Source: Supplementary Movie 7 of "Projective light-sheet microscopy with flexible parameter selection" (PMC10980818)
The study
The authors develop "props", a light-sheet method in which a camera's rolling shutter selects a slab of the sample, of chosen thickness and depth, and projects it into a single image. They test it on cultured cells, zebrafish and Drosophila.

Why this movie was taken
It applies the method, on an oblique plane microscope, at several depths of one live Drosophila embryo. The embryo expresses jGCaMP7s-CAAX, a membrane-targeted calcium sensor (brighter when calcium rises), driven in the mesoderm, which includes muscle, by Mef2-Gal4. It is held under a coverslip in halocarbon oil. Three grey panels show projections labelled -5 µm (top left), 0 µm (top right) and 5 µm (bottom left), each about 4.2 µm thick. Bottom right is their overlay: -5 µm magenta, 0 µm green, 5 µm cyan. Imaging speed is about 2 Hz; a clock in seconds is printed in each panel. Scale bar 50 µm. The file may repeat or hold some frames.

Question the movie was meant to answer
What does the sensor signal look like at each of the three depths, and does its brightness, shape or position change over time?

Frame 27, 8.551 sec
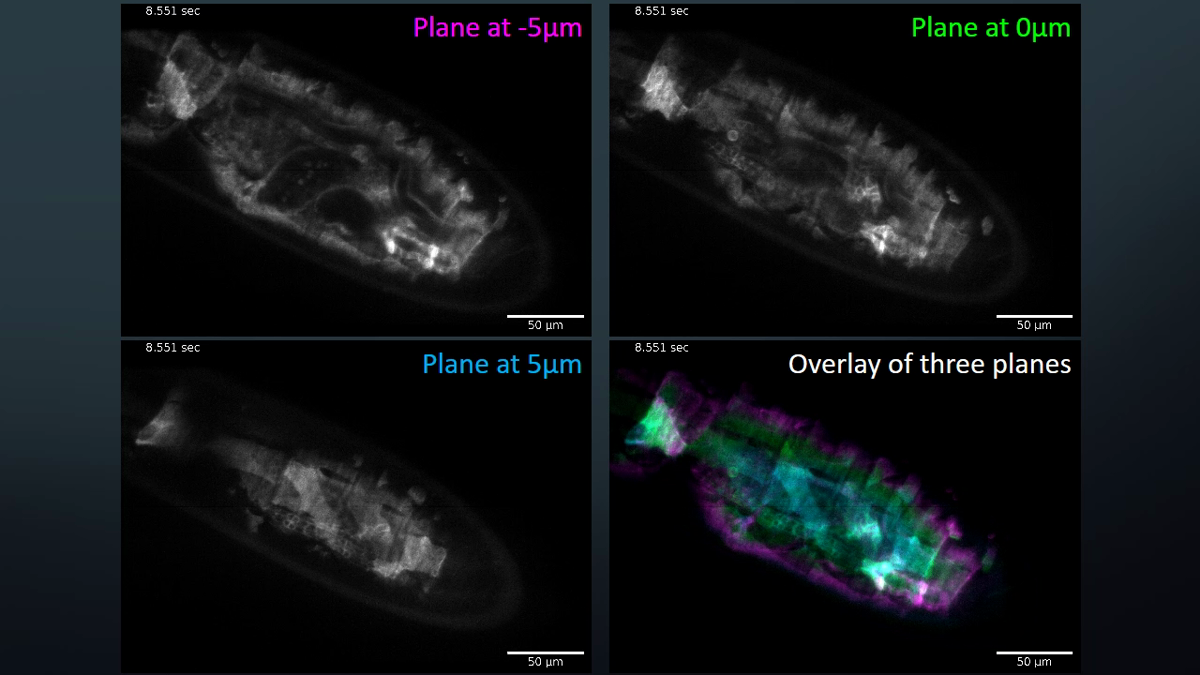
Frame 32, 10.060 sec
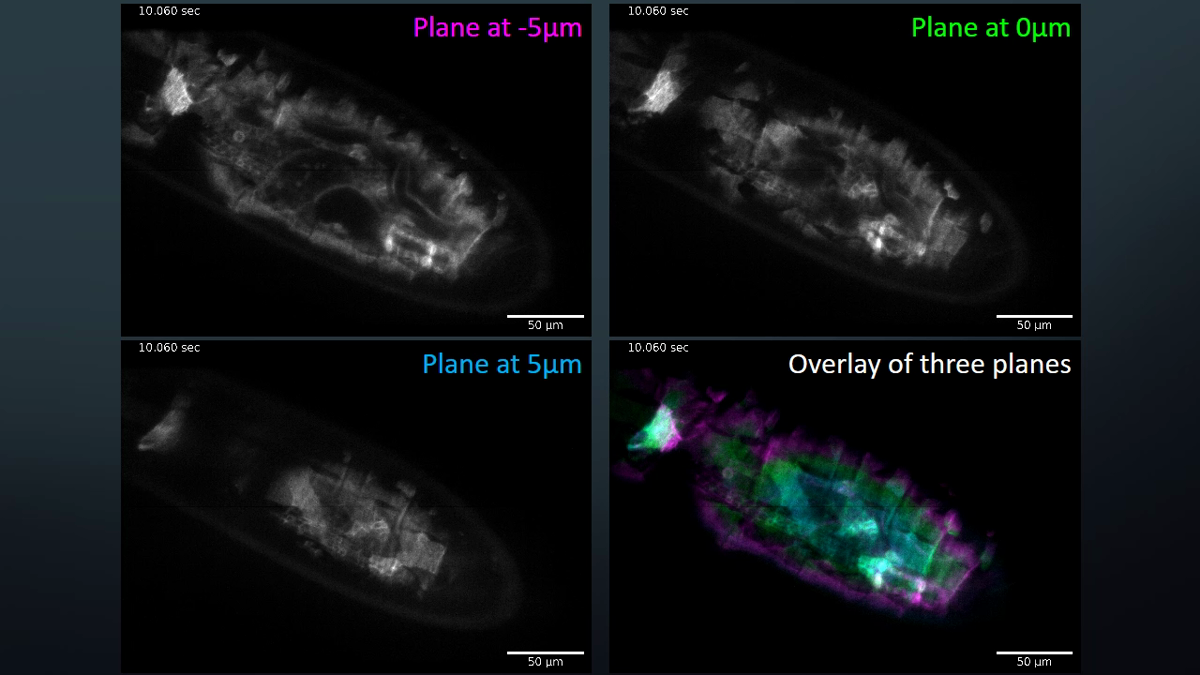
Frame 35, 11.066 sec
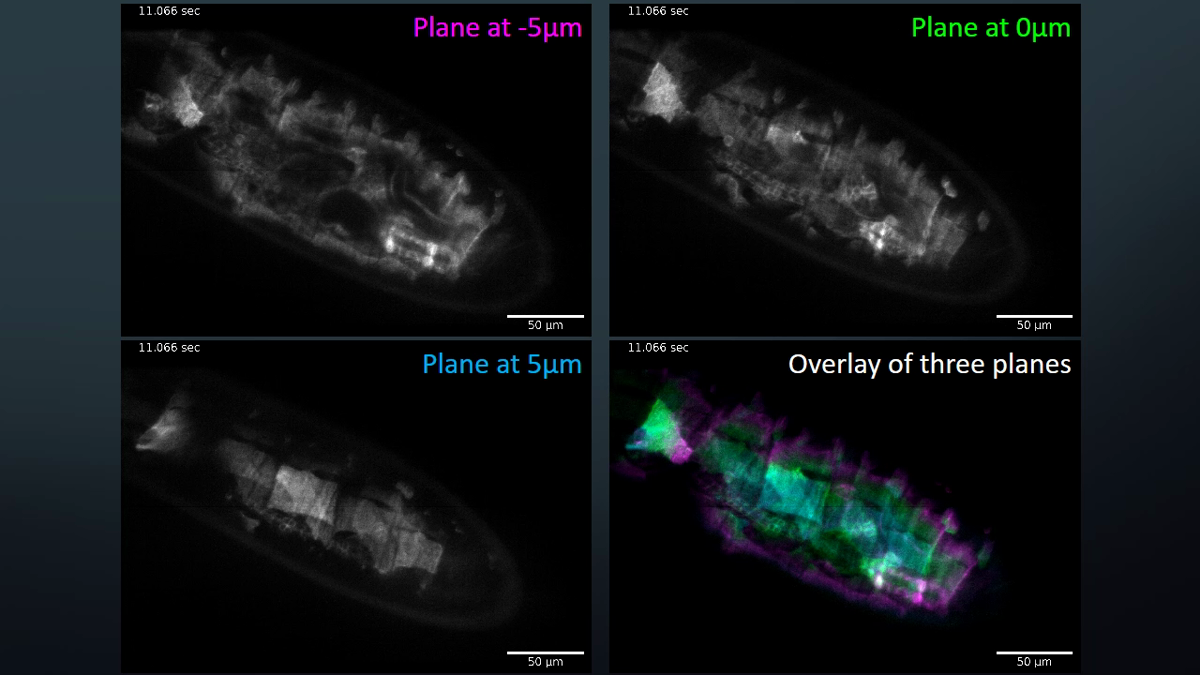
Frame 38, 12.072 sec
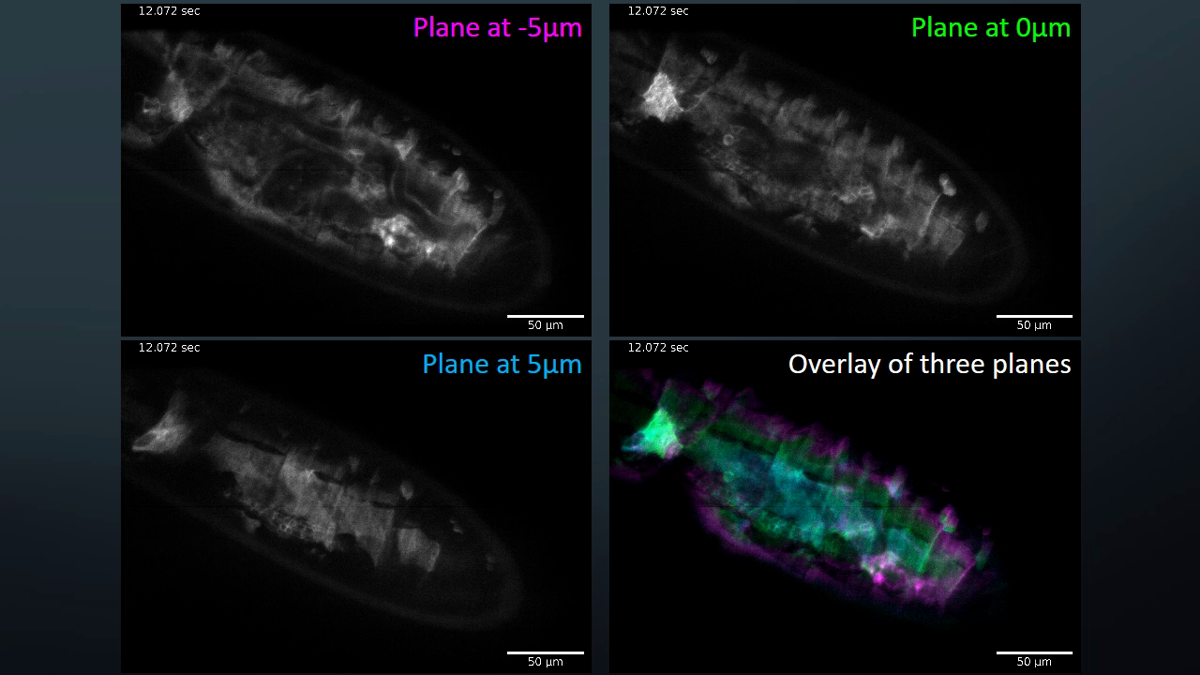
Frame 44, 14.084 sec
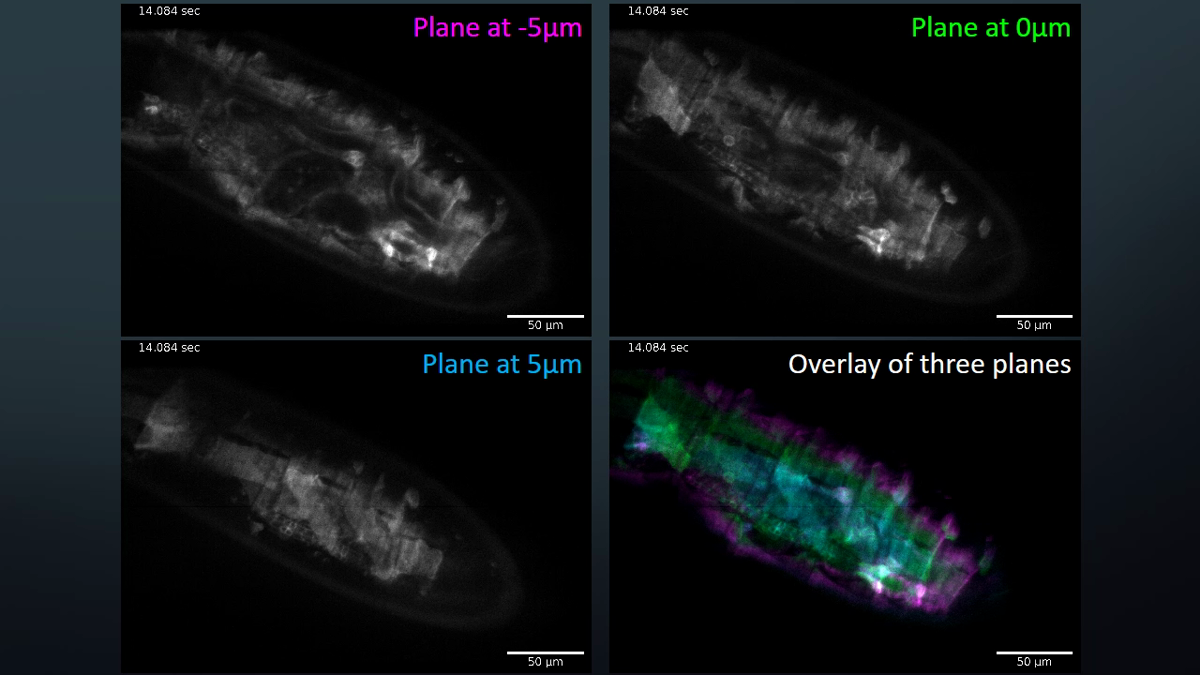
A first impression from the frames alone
The oblique band brightens repeatedly with little shortening, then contracts strongly once. Seen: the oblique band brightens near 7, 13, 26, 30–31 and 46 s without clear shortening, yet after brightening at 34.2 s it shortens from about 62 to 33 µm and buckles inward. Lengthwise fibres in the same block fire at other times. Inference: sub-contraction calcium transients, a threshold in excitation-contraction coupling, or activation against a load could explain this. Different calcium amplitudes are the simplest alternative.

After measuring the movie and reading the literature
Fly muscles flash without shortening, then contract
In one live fly embryo, an oblique muscle brightened on a calcium sensor two to four times with no measurable shortening, and in its one contraction it brightened more and shortened by a quarter or more.

The tests that would decide cause, a calcium-insensitive marker and blocked nerve input, cannot be run on these movies. What can be tested is whether one oblique muscle brightens without shortening. It does, but in fewer events than listed.

After removing held frames I registered each frame and compared the band with its neighbours. The band rises 15-38% at seven listed times. Four of seven stand out from neighbours (25.7, 46.3, 30.7 and, marginally, 7 s); three do not (13, 28, 48 s). Across 79 single-frame steps, three rises and no falls exceed two SD. At 25.7 s the band rises 38% while neighbours and the 0 µm slab rise 7%, so depth movement is a poor explanation there. At 13 and 31 s it remains possible.

Length changes lie between -0.6 and +0.8% in 8 of 8 flash pairs, against a noise SD of 0.7%. The same measure detects the one real contraction: -3.8% at 34.2 s and a further -25% half a second later. So shortening had already begun at 34.2 s. The fibre then sinks into the 0 µm slab, spanning about 40-46 µm; the reader's 33 µm is too short.

The band may not be special: the lengthwise block contracts 31% at 1.5 s and brightens at 21.1 s with little length change, though that second event is weak. In Movie 5, at about 50 Hz, one fibre nearly doubles in brightness with about 1-1.5% shortening at most. This supports the pattern, but also shows that small shortenings exist that the 2 Hz movie could miss, and that brightness alone does not predict shortening between fibres. Movie 6 was viewed only.

Graded activation is my leading account, at even odds: the contracting event is brighter overall. Against it, the first brightness step of the contraction equals that of the largest flash, and there is only one contraction. Load is a serious rival: the front of the embryo pulls away around the 25.7 s flash, though motion beside the band is ordinary. A true threshold is not shown.

The paper mentions calcium increases with contraction, and its Fig. 3c-d displays an uncommented transient with little movement. The nearest work opened counted larval muscles as active only if they both brightened and shortened. My open-access searches found no report of such events in fly embryos, but Crisp 2008 was not read, and such events are expected from ordinary muscle physiology. Real, modest, cause untested.

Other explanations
1. Activation against a load, 30%. For: Movie 5 fibre; at 25.1-26.7 s the front of the embryo pulls away, with a dark gap at 0 µm just around the 25.7 s flash. Against: motion near the band is not unusual at 25.7 s (13th-53rd percentile) or 30.7 s (8th-30th).
2. True threshold in excitation-contraction coupling, 8%. One contraction cannot separate a step from a steep smooth curve.
3. Brief or tiny shortening missed at 2 Hz, 7%. For: 0.5 s sampling, and about 1.5% shortening in Movie 5. Against: absent in 8 of 8 flash pairs.
4. Tissue moving in depth, 5% for 25.7 s, likelier for 13.1 and 31.2 s. At 13.1 s nearby posterior motion is at the 98-99th percentile and 0 µm rises 23%. At 25.7 s neighbours and 0 µm rise only 7%.
Nerve or muscle origin cannot be told.

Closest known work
Nearest: PMC13615696 (opened, passages): GCaMP6f in single larval muscles; muscles were scored active only if they brightened and shortened. Same: single-muscle calcium with shape. Differs: larva; brightening without shortening not scored. Left as new: such events, in one embryonic muscle here.
PMC11175612 (opened): myogenic then neurogenic embryo movement; movement only in passages read.
PMC7573238 (opened): L-type channel and Dstac in larval excitation-contraction coupling.
PMC8134441, PMC13183466 (notes a neuromuscular safety factor), PMC3586699 (worm muscle calcium): opened, related only.
Crisp 2008 and Peron 2009, perhaps the closest, were seen only as references, not read.

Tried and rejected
Held frames: removed. Depth shift: rejected for 25.7 s, unlikely for 46.3 s, not rejected for 13.1 and 31.2 s. Saturation: none in the band at the flashes checked; affects the lengthwise block at 0.5-2 s. Bleaching: baseline drift from about 90 to 65 is too slow. Missed twitches: reduced, not excluded. Lengthwise-block shortening at 19.1-19.6 s: poor matching (0.72), not used. My earlier statement that no neighbour moves near 25.7 s was wrong and is withdrawn: the front pulls away then. Threshold value: not measurable here.

